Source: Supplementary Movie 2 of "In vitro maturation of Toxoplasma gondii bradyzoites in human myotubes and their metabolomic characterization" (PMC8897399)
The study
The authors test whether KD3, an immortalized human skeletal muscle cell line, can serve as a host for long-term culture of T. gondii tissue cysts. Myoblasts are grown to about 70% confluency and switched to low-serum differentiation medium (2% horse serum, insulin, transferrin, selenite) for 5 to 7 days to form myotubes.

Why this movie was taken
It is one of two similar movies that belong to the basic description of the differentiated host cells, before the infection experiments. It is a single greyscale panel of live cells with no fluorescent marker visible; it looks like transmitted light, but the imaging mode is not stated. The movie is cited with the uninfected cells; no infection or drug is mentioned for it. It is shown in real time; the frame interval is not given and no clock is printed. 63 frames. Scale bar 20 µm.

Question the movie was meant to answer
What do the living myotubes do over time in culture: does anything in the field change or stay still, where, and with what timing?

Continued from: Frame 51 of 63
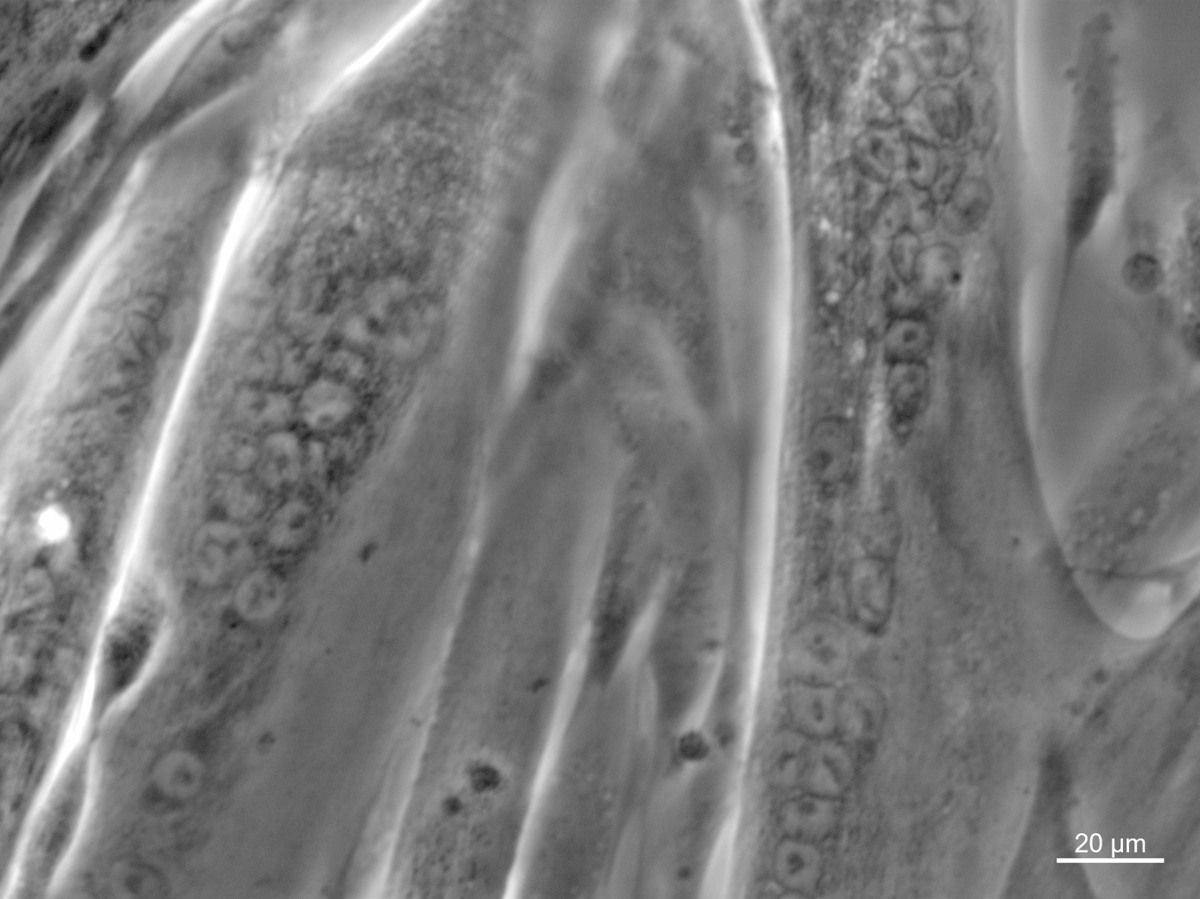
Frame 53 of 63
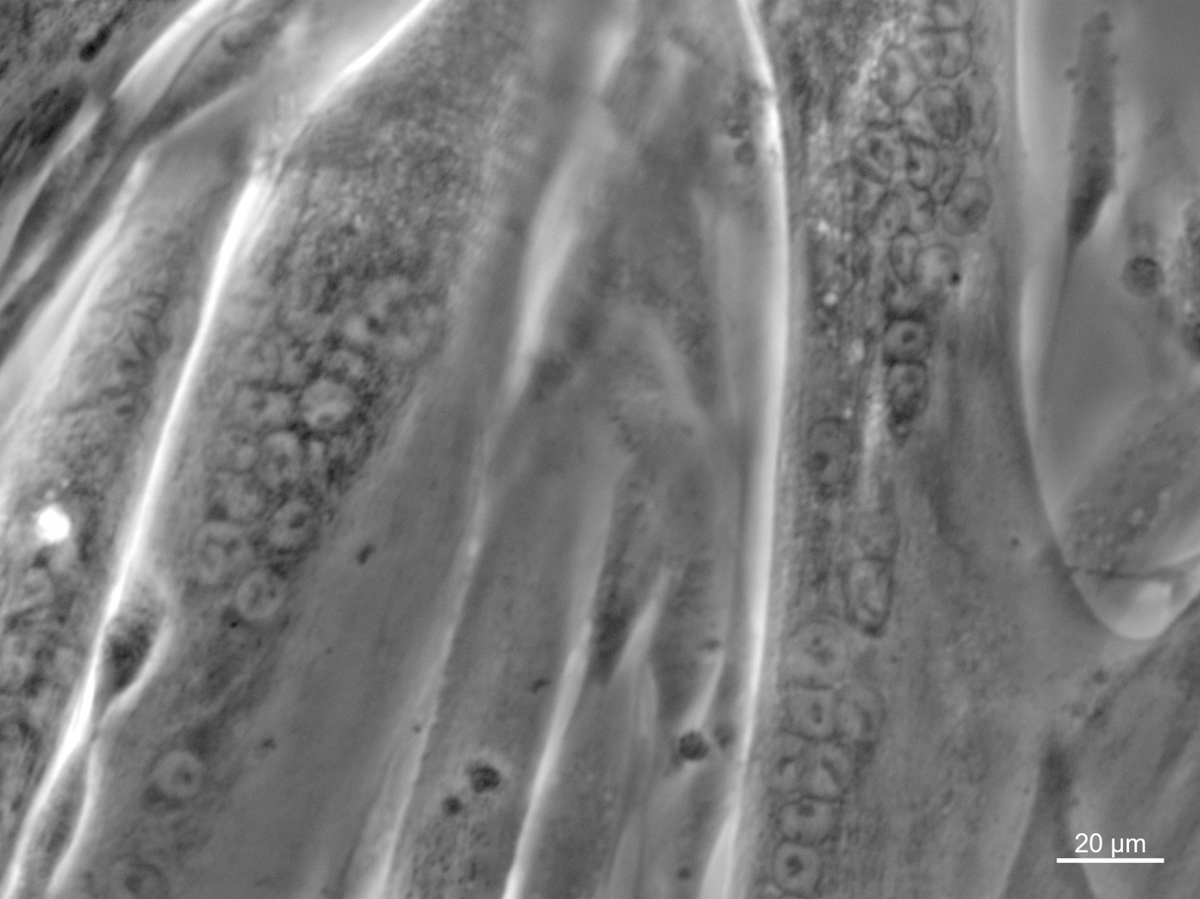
Another twitch follows only three frames after the last. The myotubes rest at frame 52, and by frame 53 the right myotube's left border has moved outward by about 0.6 µm, with the bright granules following by about 0.35 µm. The left myotube shortens by about 0.35 µm in the same step. Border movement and shortening are almost the same as at frame 50, but the lower nuclei of the right myotube slide about 0.4 to 0.5 µm along the axis, several times further than then.

The same sideways bowing with more lengthwise movement means that the contraction is not a fixed, all-or-none unit. Probably a different length of the right myotube, including parts beyond its lower visible end, is recruited each time. Irregular spacing with similar amplitude suggests a trigger that fires at random more than a steady pacemaker. A purely sideways tug by a neighbour would not produce this lengthwise slip. Cells between the myotubes remain still, and nuclei in both syncytia keep their order.

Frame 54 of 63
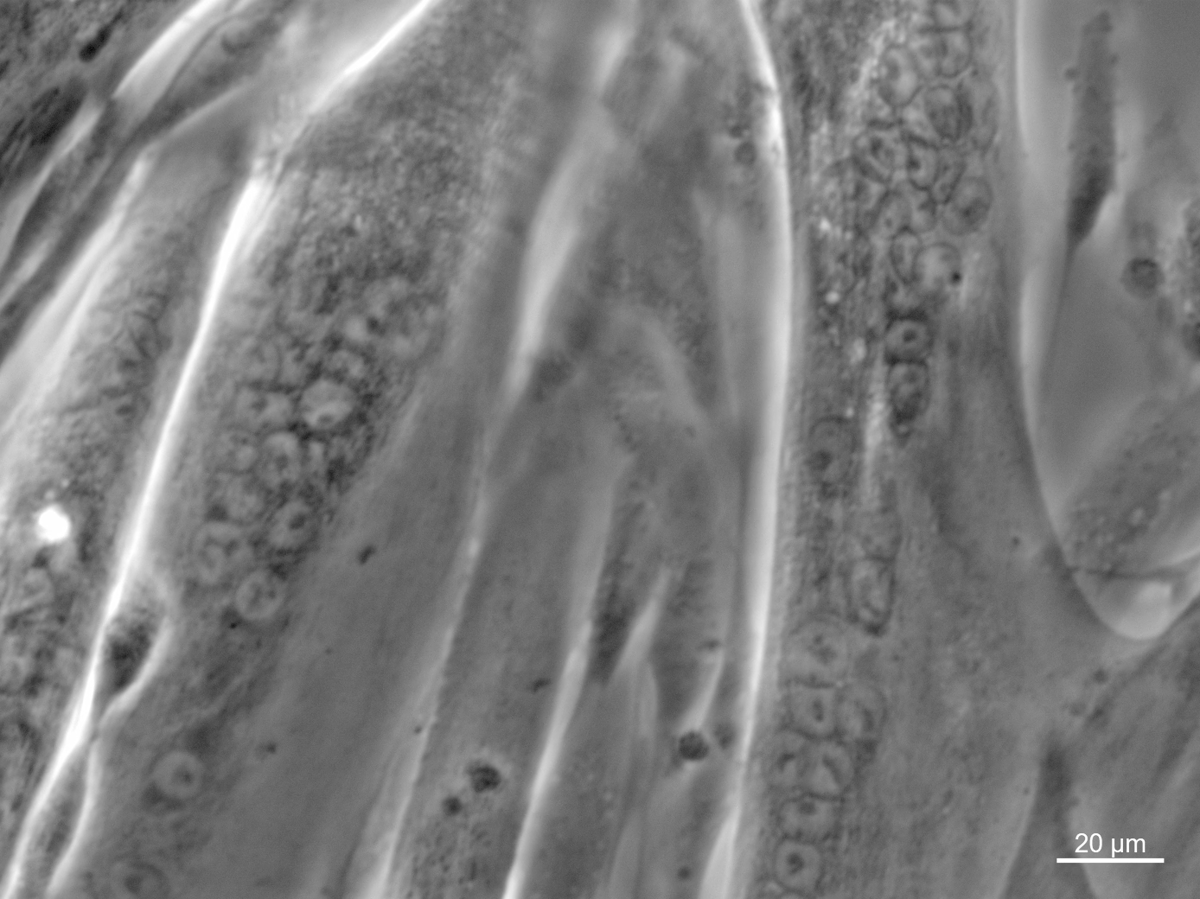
Both myotubes relax from the twitch in one step. The right myotube's left border moves back inward by about 0.6 µm, more than nine tenths of its excursion. The bright granules follow by about 0.3 µm, the lower nuclei slide back along the axis by about 0.35 to 0.45 µm, and the left myotube's granular regions regain their resting separation.

Sideways and lengthwise movements reverse together, so they belong to one contraction. Recovery is more complete than after the stronger twitches, which supports the idea that larger strain leaves a slower remainder. Elastic recoil after cross-bridge detachment is the likely cause, with falling calcium as the probable but unseen signal. The nuclei have again travelled as passive cargo with the cytoplasm and returned to their places, so these contractions do not rearrange them over this time. The dark bodies outside the right border and the far-right rounded body show no clear response.

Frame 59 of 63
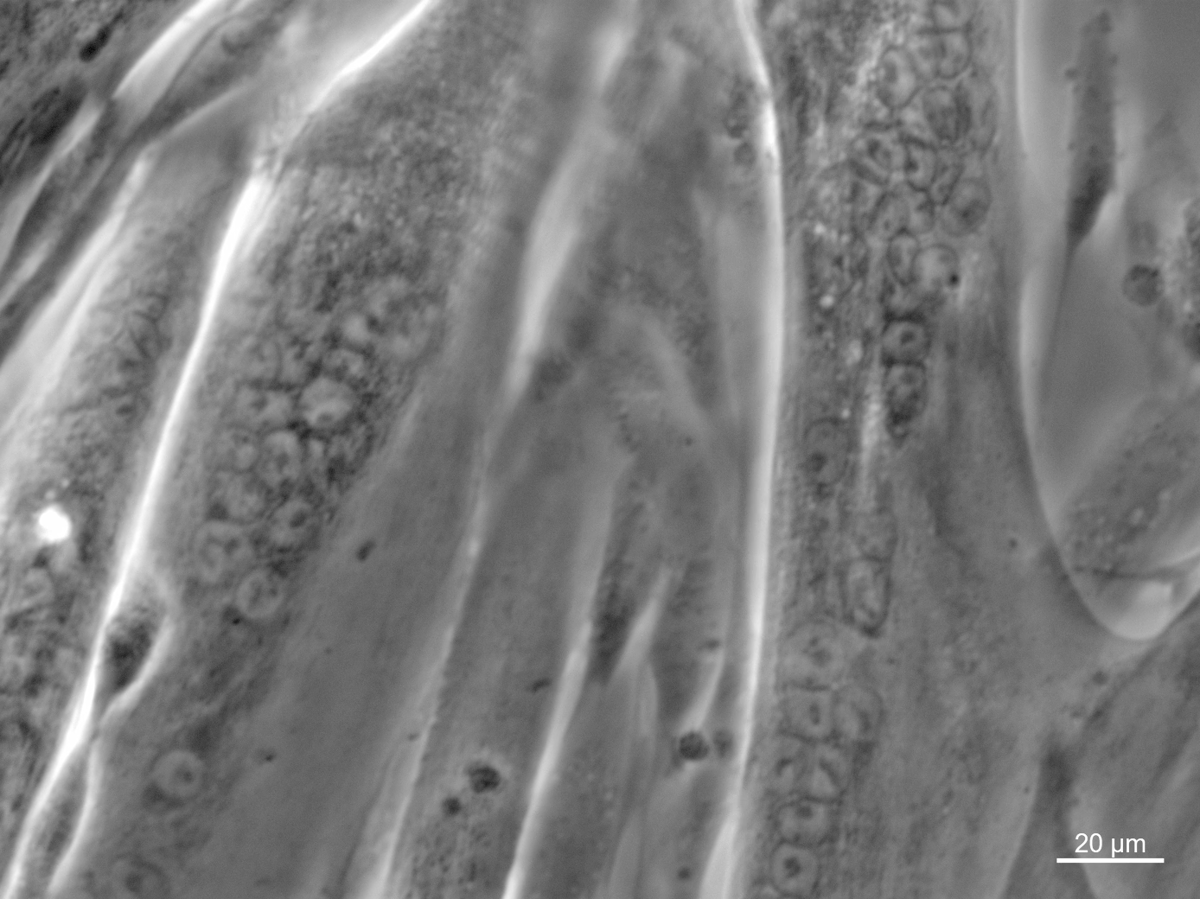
The myotubes give their strongest twitch of the recording so far. They rest through frame 57, begin to move at frame 58, and by frame 59 the right myotube's left border has moved outward by about 1.5 µm. The bright granules follow by nearly 1 µm and the paired central nuclei by about 0.6 µm. The lower nuclei slide 0.6 to 0.8 µm toward the lower end, while the upper nuclei slide only 0.2 to 0.25 µm. The visible segment is thus stretched slightly along its axis, as if the shortening portion lay beyond its lower end. The opposite border shifts about 0.5 µm inward beside the cleft.

In the left myotube the upper granular regions draw 1.2 µm closer, about 3% of their separation, and nuclei are pulled 0.2 to 0.3 µm toward that site. There the contracting stretch is in view. Cells lying between the two myotubes move by less than 0.05 µm, so the shared timing is not carried through them. Coupling or attachment outside the field is a better guess. The far-right rounded body drifts about another micrometre.

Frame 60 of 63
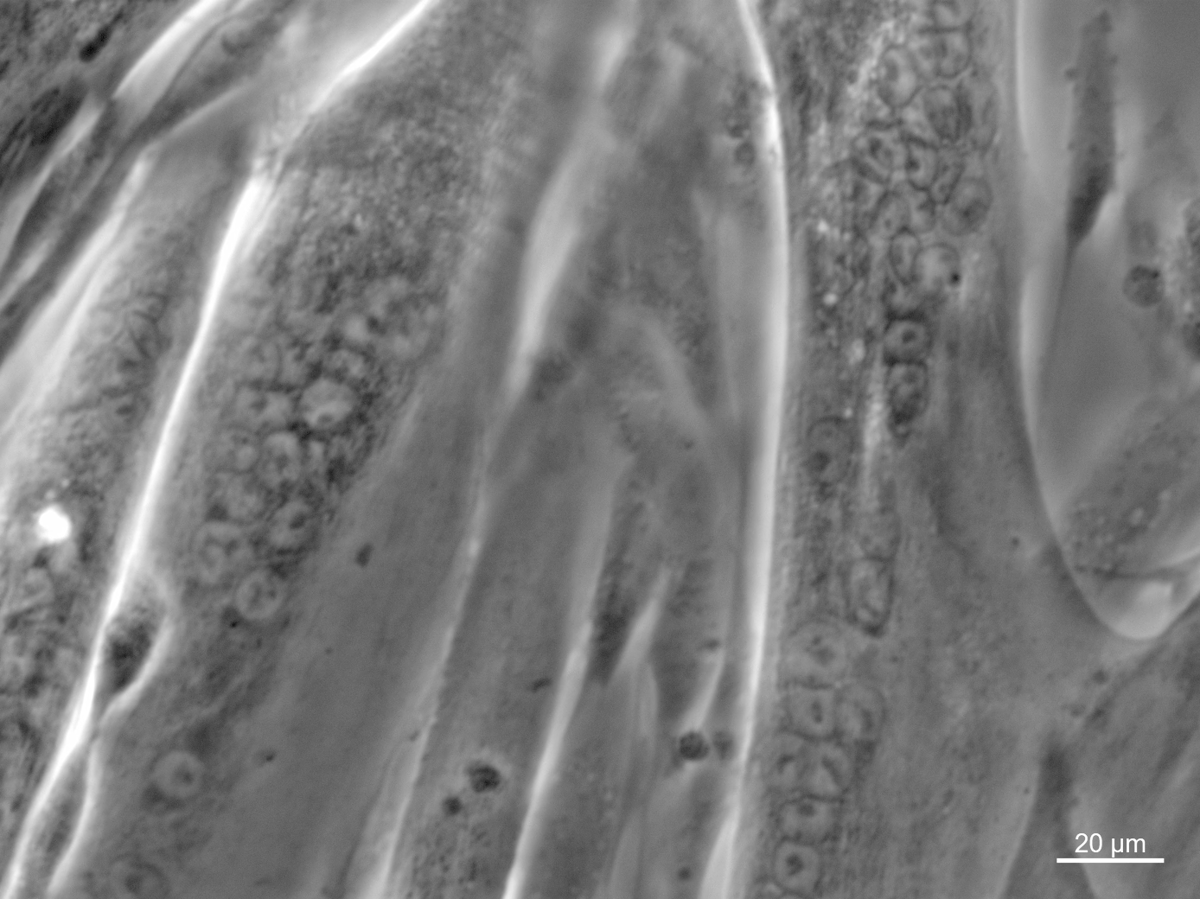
The strongest twitch begins to relax, more slowly than the others. The right myotube's left border moves back inward by about 0.8 µm, only about half of its excursion, where earlier twitches had recovered roughly three quarters or more in one frame. The bright granules return by about 0.5 µm, the central nuclei by almost 0.4 µm, and the opposite border by about 0.4 µm. The left myotube regains about 0.7 of the 1.2 µm it had shortened.

Slower recovery in both syncytia suggests that force itself is fading gradually, probably because more cross-bridges were engaged or calcium stayed high for longer. A purely local viscous delay in the right flank would not be expected to appear in the left myotube too. Sampling may contribute, since frame 59 could have caught this twitch nearer its peak than usual. The cells between the myotubes are still. Shape and nuclear order are already close to those at rest.

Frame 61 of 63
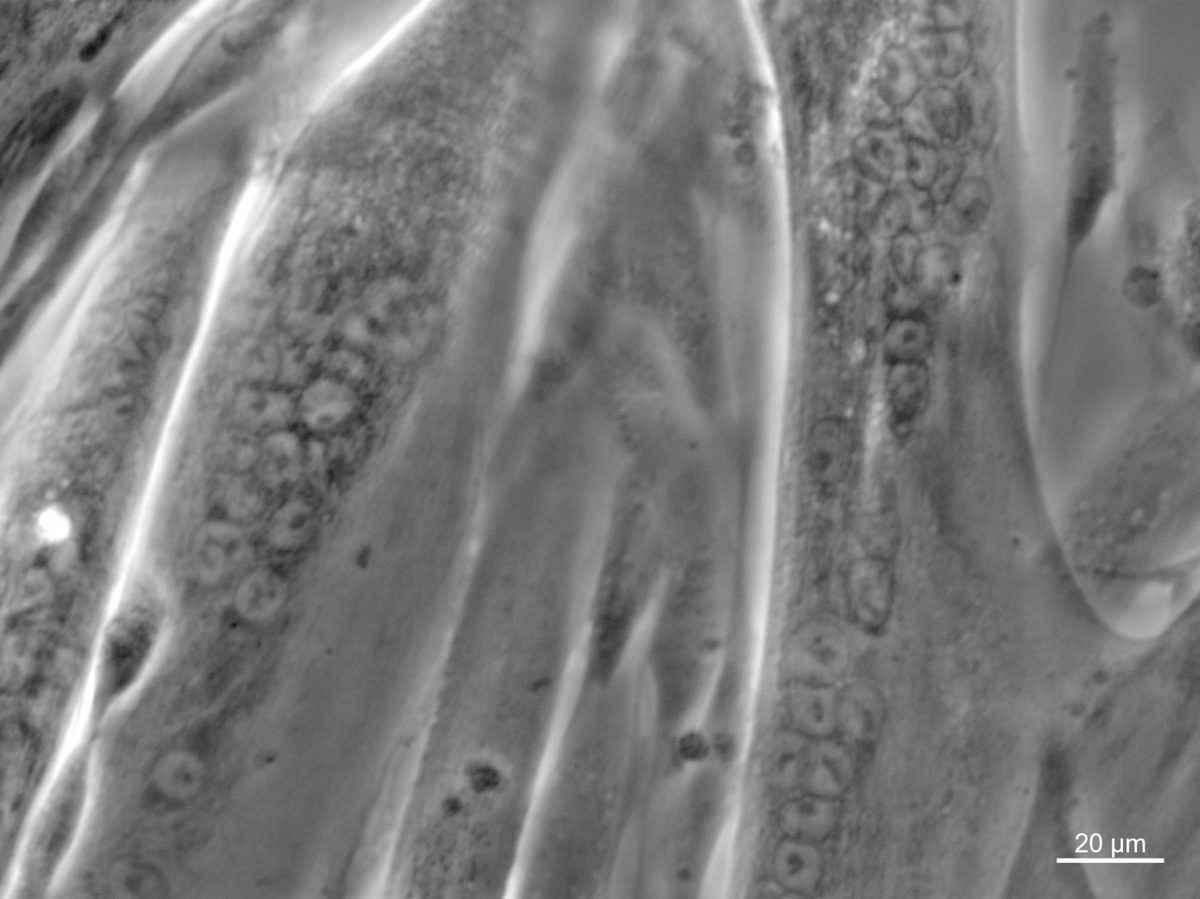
Relaxation of the strong twitch continues. The right myotube's left border moves a further 0.45 µm toward its nuclei, the bright granules by about 0.25 µm and the paired central nuclei by about 0.15 µm. The left myotube's granular regions separate by almost 0.4 µm more and are nearly back at their resting distance.

Two frames have now recovered a little over four fifths of the right border's excursion, so it has not passed beyond its earlier resting place and no active inward pull is needed. A large twitch followed by a return in shrinking steps fits force that decays as cross-bridges detach, together with viscoelastic recoil. Falling calcium would explain the timing but is not reported here. The left myotube again leads slightly in recovery, as it did at frame 51. The opposite border of the right myotube settles back by another 0.1 µm, so the whole width is returning to rest together.

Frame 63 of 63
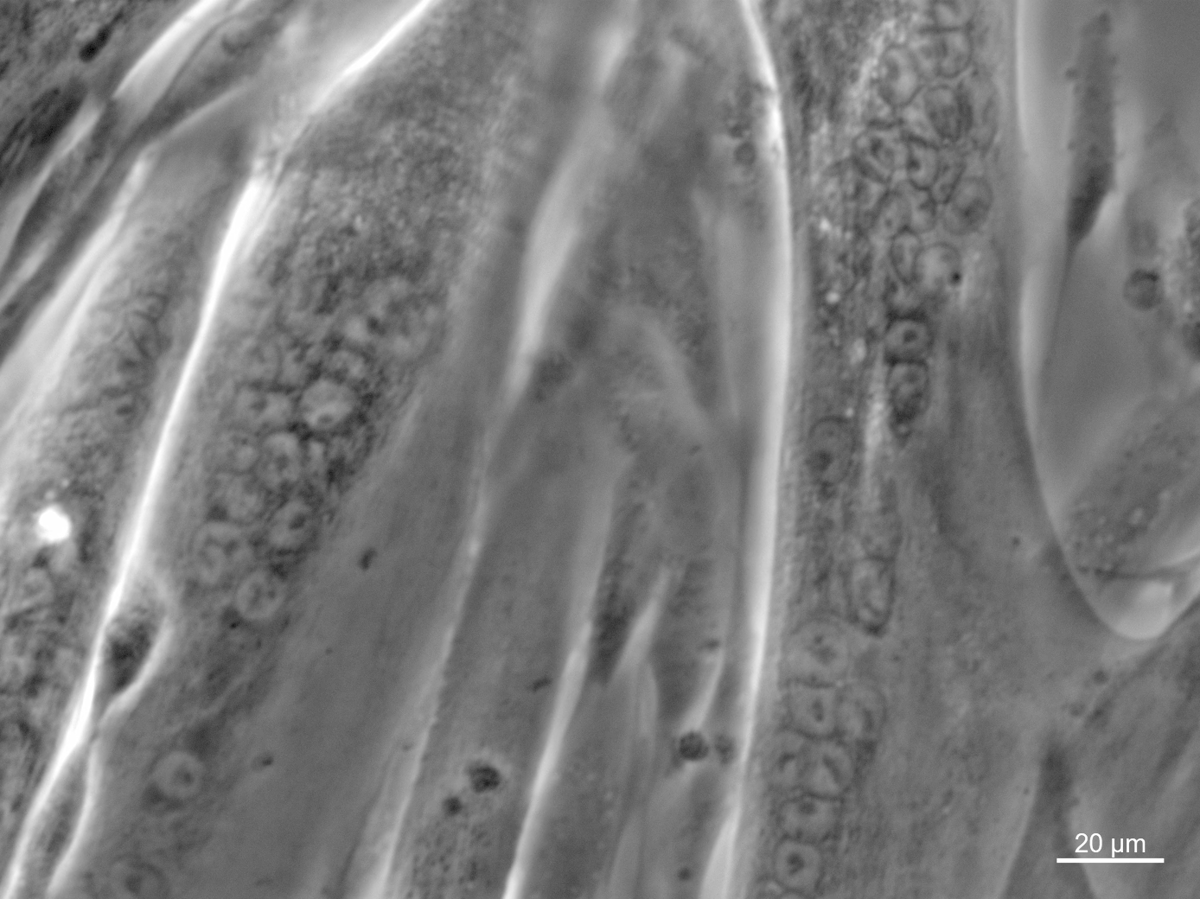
Both myotubes come to rest. Over the last two frames the right myotube's left border settles inward by little more than 0.1 µm and the left myotube regains the last 0.1 µm of its length. About nine tenths of the strong excursion is then recovered. This slow tail fits viscoelastic relaxation, and no new twitch begins. The loose particles over the left myotube only jitter.

Over the whole movie, then, two neighbouring syncytia contract briefly and irregularly in step, at least eleven times after a quiet start. The right myotube's bowed flank straightens outward by up to about 1.5 µm, and the upper part of the left one shortens by up to about 3% along its axis. The cells between them stay still. These are spontaneous twitches, most simply explained by actomyosin working under bursts of calcium release. The trigger, the calcium and the myofibrils themselves are not visible, so full coupling of membrane voltage to contraction is probable but not demonstrated.

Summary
KD3 myoblasts have fused into long syncytia whose nuclei share one cytoplasm, and these myotubes twitch spontaneously. The resting shape is the one held between events. In each twitch the right myotube's bowed left flank moves outward, as if straightened by tension along its length. In the same frames, the upper cytoplasm of the left myotube shortens along its axis.

Twitches peak near frames 7, 11, 17, 22, 25, 27, 32, 35, 43, 50, 53 and 59. The flank moves about 0.15 to 1.5 µm, and the left myotube shortens by up to 1.2 µm over 38 µm, about 3%. The largest are at 25, 32 and 59. Most rise in one or two frames and largely recoil in the next; the one at 59 takes longer. Actomyosin driven by calcium release is the likely cause, but no marker reports it and striations are not clear.

The rounded body beside the far-right slender cell moves some 20 to 25 µm over the movie. Particles over the left myotube drift roughly 10 to 25 µm in a similar direction. They do not follow the twitches, so moving medium carrying debris or detached cells explains this better than blebbing or crawling.

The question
Both myotubes twitch repeatedly and irregularly, two to eight frames apart, and rest between events; compare frames 24, 25 and 26, or 57, 59 and 63. The cells lying between them move by less than about 0.05 µm, which rules out stage jolts. The right myotube's opposite border shifts up to about 0.5 µm in the strongest twitches. Nuclei are carried along and return, so their arrangement does not change.

The authors' caption also calls these twitching myotubes, and the companion movie shows similar brief movements of up to about 1 µm. Without a frame interval I cannot give rates, and brief peaks may fall between frames.

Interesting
Two syncytia twitch in step while cells between them stay still. They might be fused, electrically coupled or mechanically linked beyond the field. Confidence is high in the synchrony, low in its cause. Wider-field calcium imaging, dye transfer and cutting one myotube would separate these.

Twitch strength varies tenfold at the flank, in similar proportion in both myotubes. A varying length of myotube may be recruited, or frames may miss the peaks. Fast calcium imaging would decide, with blebbistatin and dantrolene to test the motor and the release channel. In fly muscle, spontaneous twitching precedes striation and helps to form it [PMC5399620]; blocking twitches and staining α-actinin would test this in KD3 cells.

Nuclei remain packed in clusters and files. In other myotubes, spreading needs Nesprin-1, microtubules grown from the nuclear envelope through Akap450, and kinesin-1 [PMC5640514]. This may be incomplete here; later time points and microtubule disruption would test it.

In the cleft beside the right myotube, a bright rounded pocket becomes angular by about frame 30. The dark line above it is already faintly present at frame 1, so a newly formed tether is doubtful. Folding of a thin edge is possible; a membrane dye would tell.

